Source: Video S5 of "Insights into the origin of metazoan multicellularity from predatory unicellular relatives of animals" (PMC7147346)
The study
The authors describe the cell structure, behaviour and life cycle of newly isolated single-celled relatives of animals (unicellular Holozoa), kept as clonal laboratory cultures. The species here is Syssomonas multiformis, clone Colp-12, isolated from a freshwater pool in Vietnam. It was grown in Pratt's medium or spring water with the flagellate Parabodo caudatus, itself fed on the bacterium Pseudomonas fluorescens.

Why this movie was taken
It is part of the basic light-microscopy description of the living cells, and follows a Syssomonas cell that starts in the amoeboid form. The cells are an untreated natural isolate. There is one panel. The paper's methods for live cells are differential interference contrast (DIC) with a 63x water immersion objective and an analog video camera, at 22 °C. No stain or fluorescent marker is mentioned for this movie, so the blue tone should not be read as a signal. Frame interval, total duration and scale are not given, and no clock or scale bar is visible in the two frames checked. Whether the recording is continuous, or the field was moved, is not stated. The small objects around the cell are not identified.

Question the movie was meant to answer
What, if anything, changes in the shape, surface and movement of an amoeboid Syssomonas cell over time?

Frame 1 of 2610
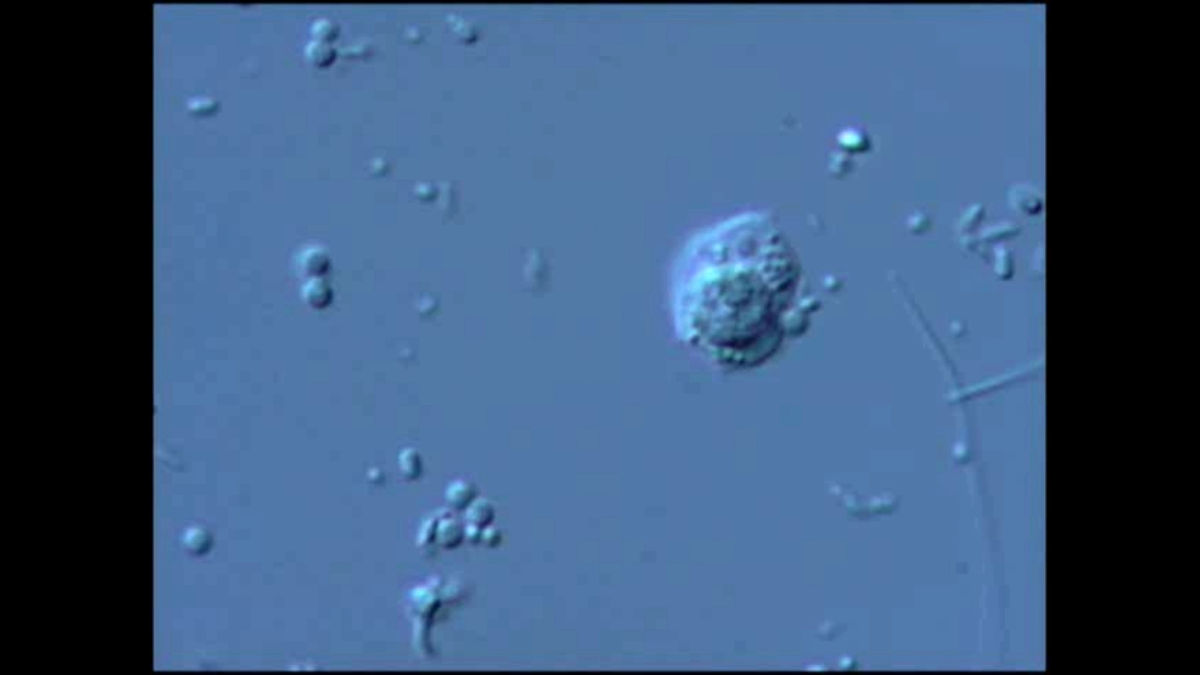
Syssomonas is a single-celled relative of animals, and this cell is in its amoeboid form, spread against the glass with no flagellum that I can make out. It has probably only just lost one: in a companion movie of the same study, a cell beside these same particles shortens and loses a flagellum about 30 µm long and ends in this cell's shape. In other work the species also lives as a swimming flagellate and as a rounded cyst, preys on other protists, and its amoebae put out short, thin filopodia [PMC8061703]. Amoeboid shape normally depends on actin: filaments assembling under the membrane push out thin, organelle-poor cytoplasm, while myosin contraction in the cortex pulls the body along or rounds it up.

Here the cell is polarised in that way. A smooth, clear rim of cytoplasm, probably actin-rich, wraps one side, while the granular interior is packed toward the other. Refractive-index differences, which make the DIC contrast, show a large, coarse, rounded mass that could be a food vacuole or dense endoplasm, a cluster of small granules or vesicles beside it, and a few rounder vacuole-like bodies near the clear rim. Small spheres touch one flank; they could be adhering particles, prey remains or blebs.

One frame cannot show whether the rim is advancing. The movie asks whether this untreated cell keeps extending and crawling, or changes its surface and form.

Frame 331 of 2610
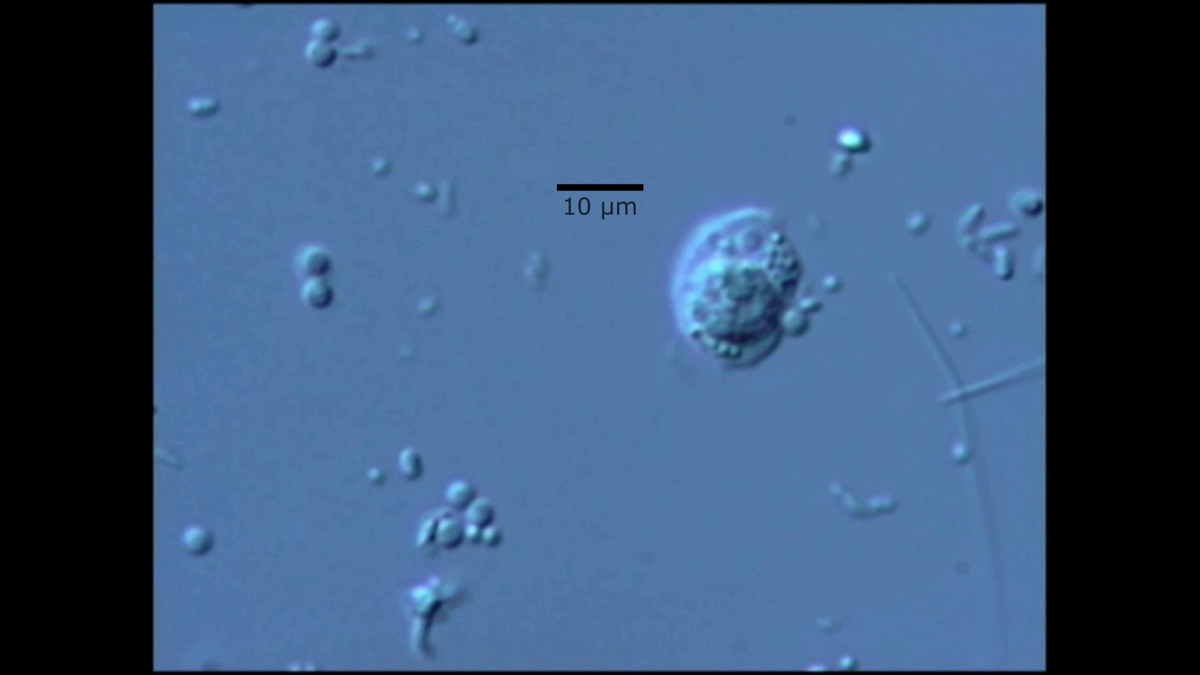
The cell is not crawling over this interval. It stays in place beside the same attached spheres while its outline slowly rounds. The clear rim, which began with an angular shoulder, fills out into a smoother, more convex arc, with only a slight outward shift at its edge, whereas a migrating cell would carry its body past its neighbours.

Cortical tension, probably from actin and myosin under the membrane, could be smoothing the surface as local protrusion weakens. Slight flow of cytoplasm into the rim, or a small change in how the cell sits on the glass, would look similar. Inside, the coarse mass, the vesicle cluster and the vacuole-like bodies keep their arrangement with small shifts, so there is no sign of vigorous streaming. A faint veil at the granular end may be a thin sheet or retraction remnant still on the glass.

The scale bar puts the cell at roughly 15 by 18 µm. It is too early to call this encystment.

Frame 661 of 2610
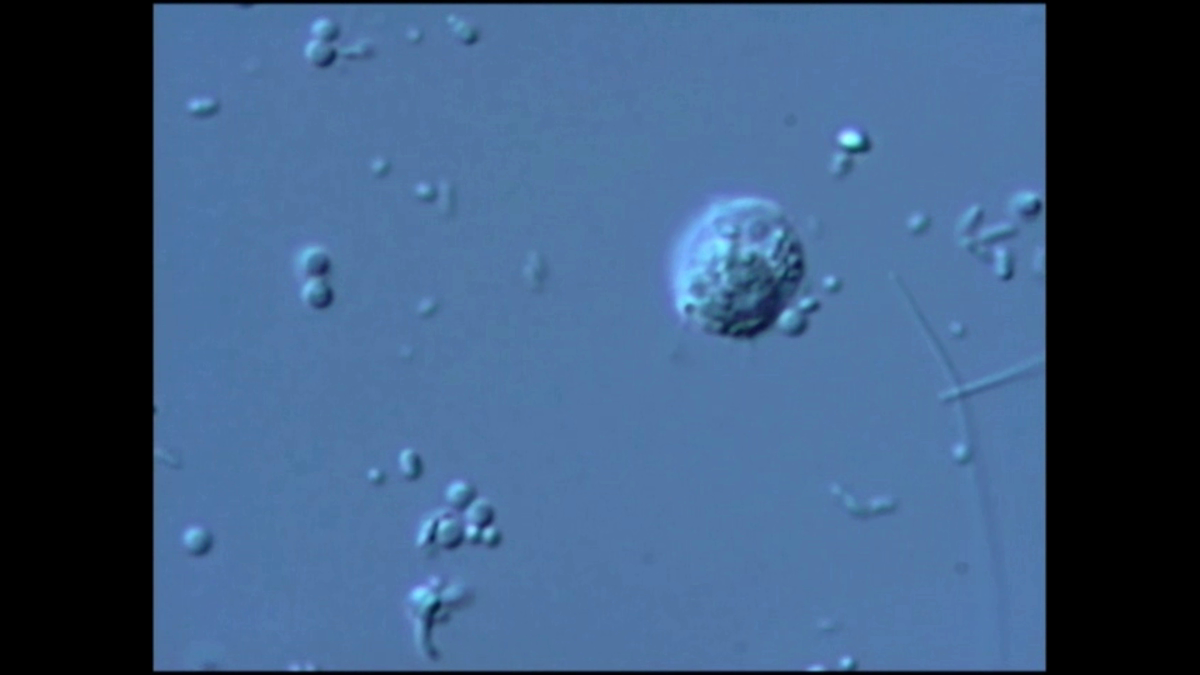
The cell is pulling in its granular end and becoming nearly spherical. A thin clear lobe there, still spread beyond the granules at the start, holds its place until about frame 400 and then draws in quickly, mostly by about frame 560, until the coarse endoplasm lies directly under the membrane. That edge withdraws by about 3 to 4 µm, while the opposite clear rim advances only about 1 µm, so the cell shortens to roughly 15 by 16 µm. This is mostly retraction, with a small displacement of the body past the attached spheres, rather than sustained crawling. A held edge that then lets go suggests adhesion there failing after tension had built up, though neither was measured.

Fine threads now project from the withdrawn edge. They resemble the retraction fibres other cells leave at lingering adhesions, and they favour my earlier retraction-remnant reading of the veil. Actomyosin contraction and loosening adhesion probably drive the withdrawal, although the threads could also be short filopodia, which Syssomonas amoebae are known to make [PMC8061703].

The coarse mass loses its sharp border as granules crowd around it, perhaps because the cell is growing taller, which would also change focus. The vacuole-like bodies persist, and no cyst wall or flagellum is evident.

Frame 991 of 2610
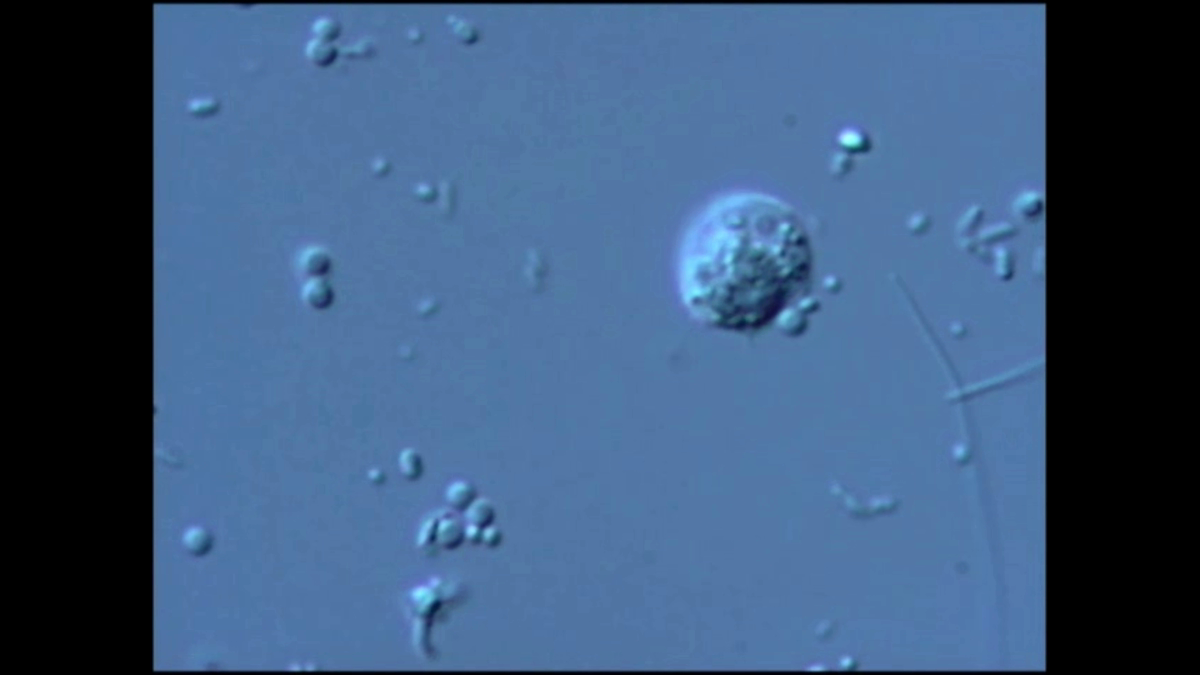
The cell has finished most of its rounding and now shifts slowly as a whole. It stays about 15 by 16 µm while its body moves roughly 1 µm away from the withdrawn granular end, relative to the fixed particles around it. The clear front edge gains slightly, the rear gives way by a similar amount, and the vacuole-like bodies move with them, so the cell is not simply shrinking.

The threads at the rear thin out and become harder to follow, one remaining as a short stub, while a faint patch stays on the glass where the veil ended. That supports retraction fibres over exploratory filopodia: the last adhesions are probably stretching and releasing under cortical tension, letting the body recoil. Weak protrusion at the clear side could add to this.

A thin clear margin now also lies outside the granules along one flank, as though the cortex were becoming more even around the cell. Focus may contribute. There is still no visible cyst wall or flagellum.

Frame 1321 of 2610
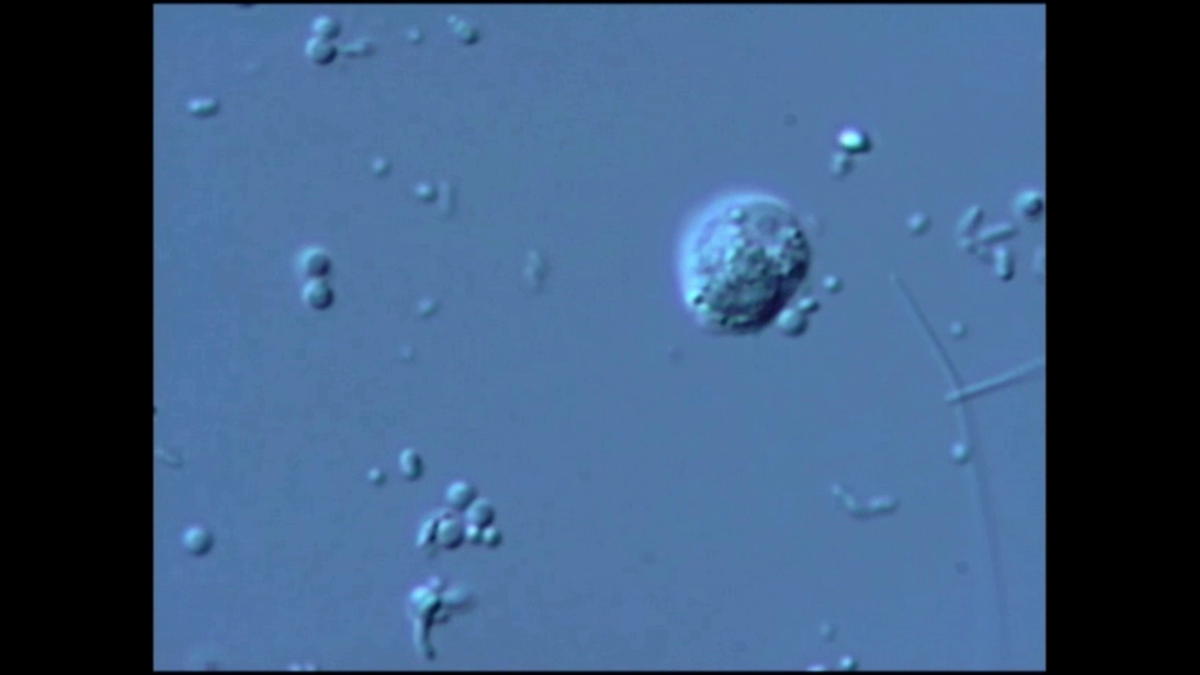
The cell has stopped withdrawing and is now rearranging its contents inside a nearly constant, rounded outline. It holds its place beside the attached spheres. A thin, clear margin reappears outside the granules at the formerly retracting end, and that edge bulges out very slightly, by less than 1 µm, while the flank next to the spheres flattens a little. The cortex there may be relaxing, or a little cytoplasm may be seeping between the granules and the membrane; a weak new protrusion or a change of focus could look similar.

Inside, the coarse mass regains a smoother, rounded border, which keeps a large food vacuole plausible. A few granules stand out against the new margin, while the vacuole-like body on the clear flank fades, probably by moving out of focus, since no emptying is seen. The last rear thread is barely traceable, so little of the earlier attachment at that end can still be seen.

No cyst wall or flagellum is evident.

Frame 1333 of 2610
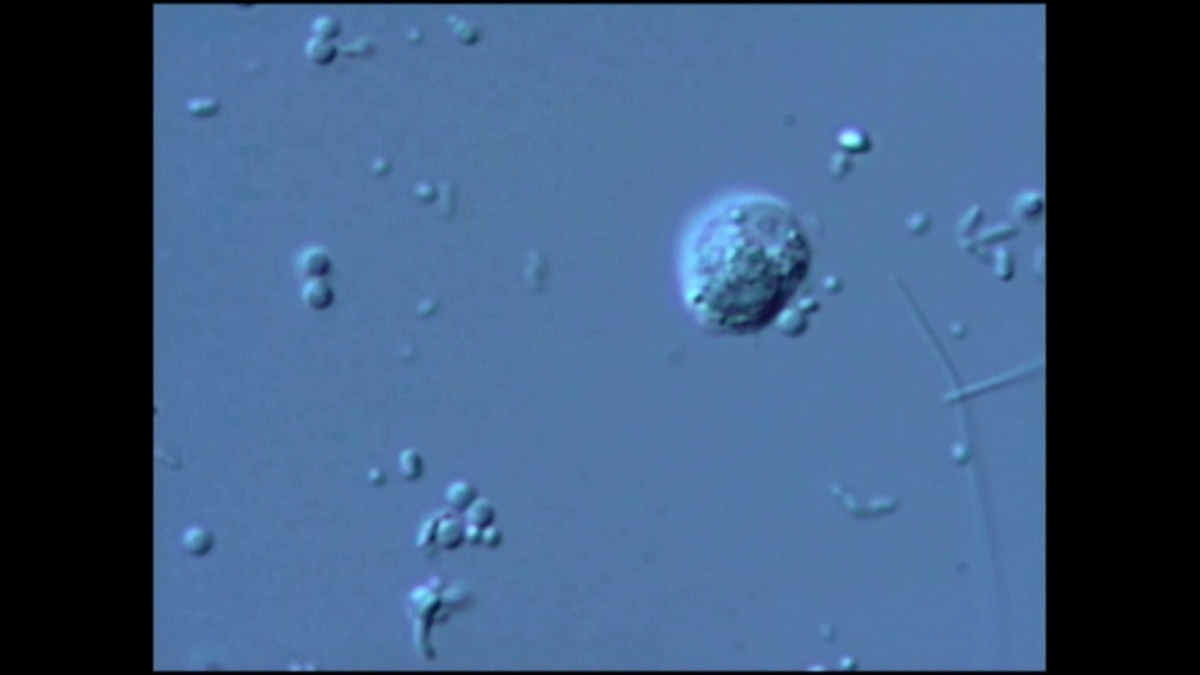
The cell did not visibly change over these 12 frames. It keeps its rounded outline beside the attached spheres, and the thin clear margin outside the granules at the withdrawn end neither widens nor closes. That margin is therefore not a fast bleb caught mid-expansion, although so short an interval cannot separate slow cortical relaxation from weak protrusion or a focus effect.

The coarse mass, the peripheral granules and the vacuole-like bodies near the clear rim also hold their arrangement, so the interior shows no rapid streaming and no vacuole discharges. The cytoplasm is probably settled, with cortical tension roughly balanced by internal pressure and what adhesion remains.

A faint, short thread can still be made out at the withdrawn edge, so at least one apparent retraction fibre may persist. I still see no clear flagellum or cyst wall.

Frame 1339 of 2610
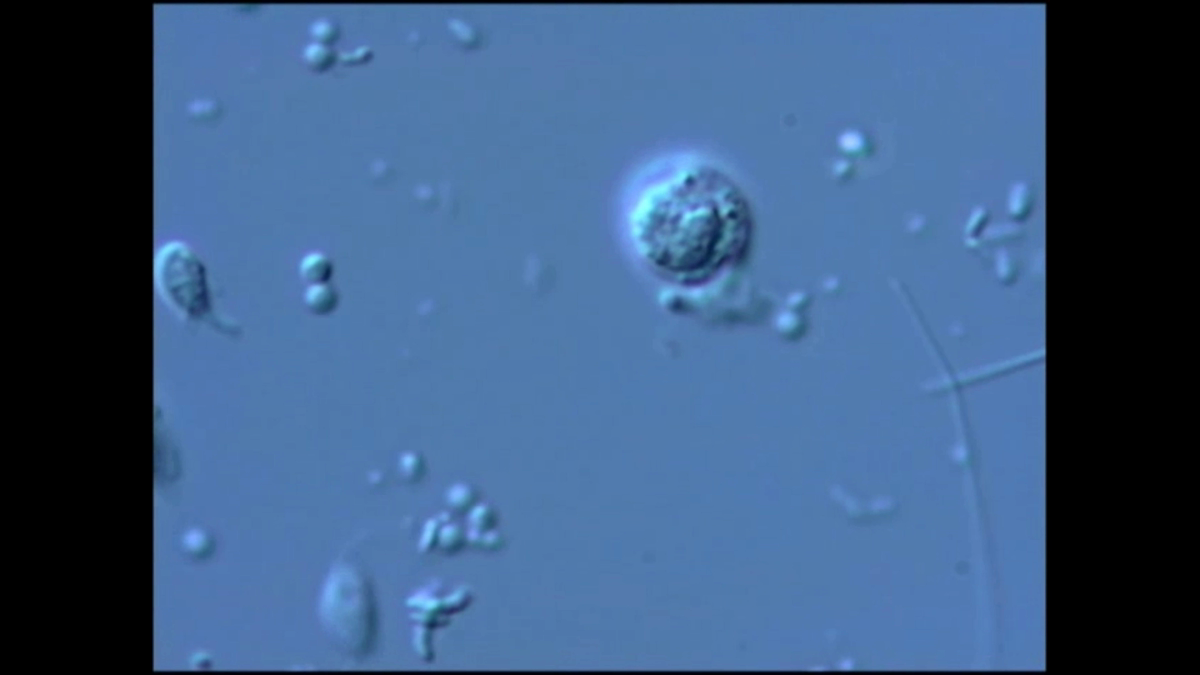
The cell has moved off its old attachment site, but this happened across a break in the recording. The body is displaced by about half its diameter between two neighbouring frames, and two other flagellate-shaped cells appear at once while the particles on the glass keep their places. The elapsed time is therefore unknown and no speed can be inferred.

The granular body is now rounder and lies clear of the spheres, displaced toward its former clear rim. An irregular, organelle-poor sheet, with one dense granule or particle at its edge, spans much of the gap. It is probably a trailing adhesion that cortical contraction has not yet pulled in, though a new pseudopod or shed material is possible. My suggestion that retraction was nearly complete was premature.

A sharply bordered mass now sits centrally, still compatible with a food vacuole, although the focal plane has changed. After the break the cell barely changes. The newcomers could be Parabodo or swimming Syssomonas.

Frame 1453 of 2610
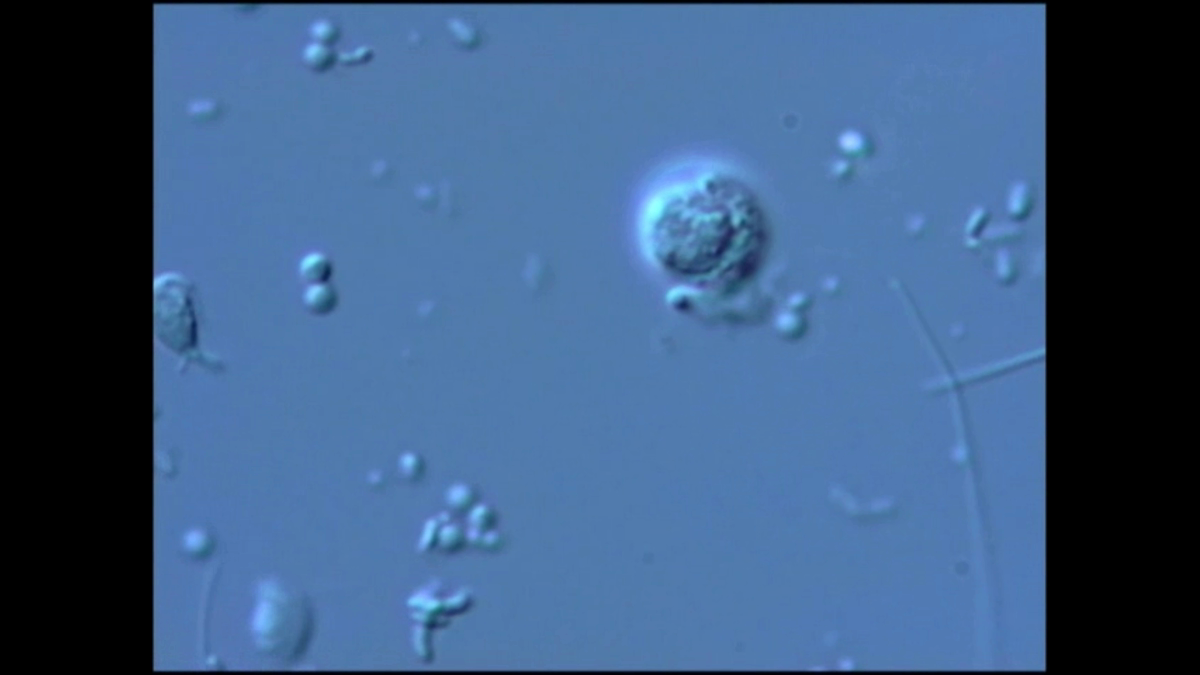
The rounded cell stays tethered at its old attachment site while its body rocks over it. The body first drifts slightly away from the attached spheres, by about 1 µm, then turns at about frame 1411 and swings back toward them by nearly a fifth of its diameter, about 3 µm. The sheet and its edge granule hardly move, so they probably still grip the glass and act as a hinge rather than as an advancing pseudopod, which weakens that alternative.

The coarse central mass and the granules beside it change their apparent arrangement during the late swing. The body has probably tilted or rolled, bringing other contents into focus, rather than streaming internally. Uneven cortical tension on the tether could drive this, as could fluid stirred by swimmers or an unseen flagellum. The flagellate resting nearby does hold its flagellum extended between about frames 1391 and 1401, shortly before the body turns, but that timing alone does not show cause.

A third flagellate darts in, pauses and leaves, and none touches the cell. Their slender bodies and fine flagella fit Parabodo, though Syssomonas swimmers are not excluded. The tethered cell shows no flagellum or definite cyst wall.

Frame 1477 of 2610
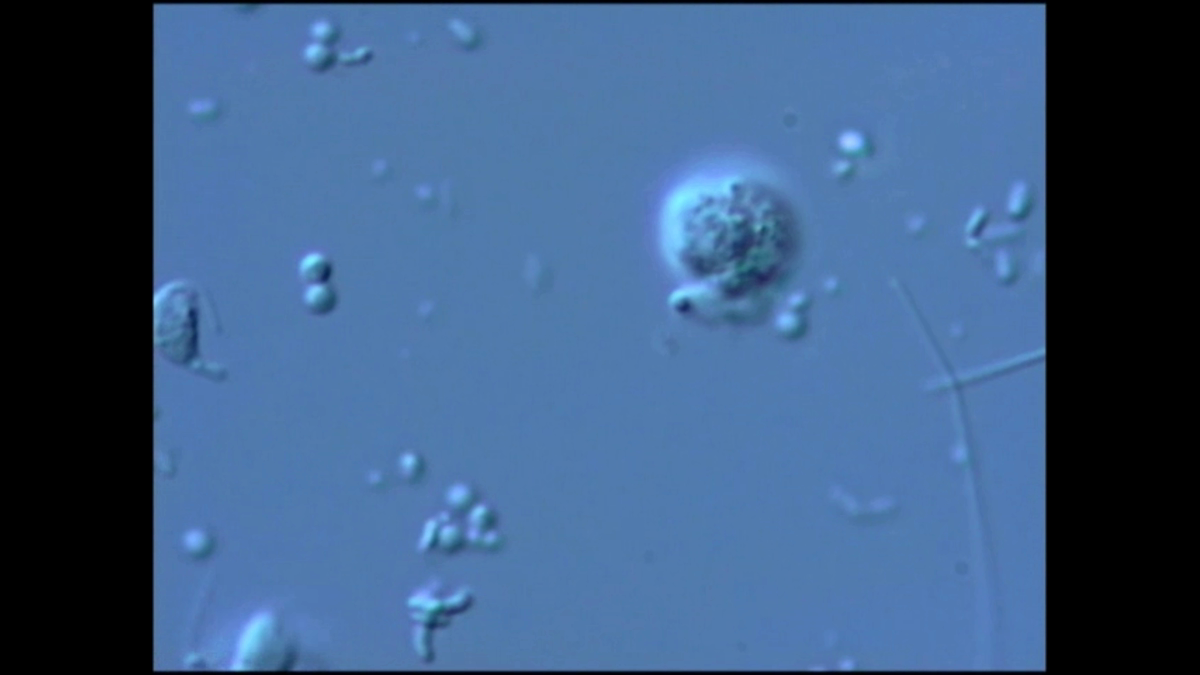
The tethered cell keeps swinging toward the attached spheres, now steadily and in one direction, by nearly a fifth of its diameter. The sheet and its edge granule hold their place on the glass, so the body is pivoting over a persistent adhesion rather than crawling.

The body rolls or tilts as it goes. The sharply bordered central mass blends into a more even field of granules, and a broad clear margin stays on the side away from the spheres. Particles on the glass remain equally sharp, so the cell itself has probably turned or risen, and this is not a refocus. A food vacuole dispersing its contents is less likely over so few frames.

The smooth, slow motion suits cortical tension pulling unevenly on the tether, or a gentle current; a hidden flagellum remains possible. Nearby, an out-of-focus flagellate turns and moves off while another stays put with a flagellum visible. Neither touches the cell.

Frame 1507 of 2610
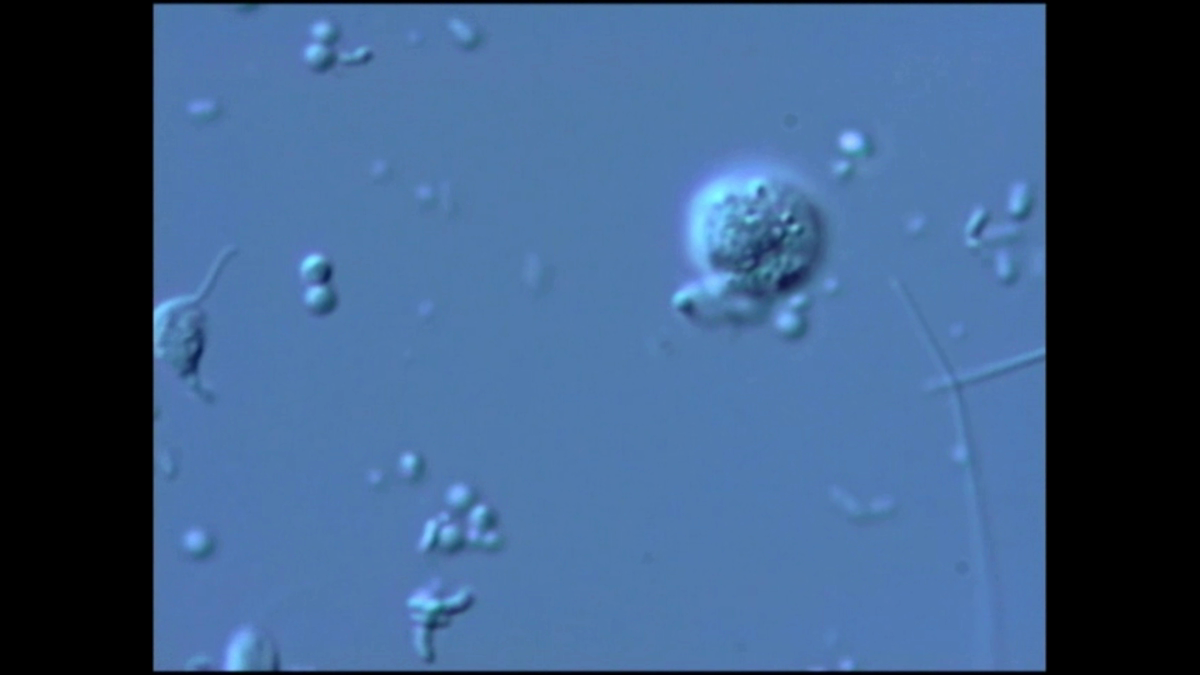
The tethered cell keeps swinging the same way, by roughly another fifth of its diameter, and seems to ease off toward the end. Its body now overhangs the sphere side of the sheet, and the sheet stays fixed beside the spheres. One persistent adhesion is therefore still holding a rounded cell that is not crawling.

The body probably keeps rolling as it pivots: distinct refractile granules, perhaps vesicles or storage bodies, appear on the side it is moving toward, and a dark area develops at its lower edge by the spheres. The sheet's edge granule loses some of its contrast, so pull on the tether may be lifting or twisting that edge. Cortical tension or fluid drag could drive this; I see no flagellum on the cell.

The stationary flagellate suddenly swings its flagellum outward late on, while a tail-like projection remains at its other end. This strengthens the Parabodo reading, and such beating could stir the fluid. However, the cell's pivot began earlier, so this stroke did not start it.

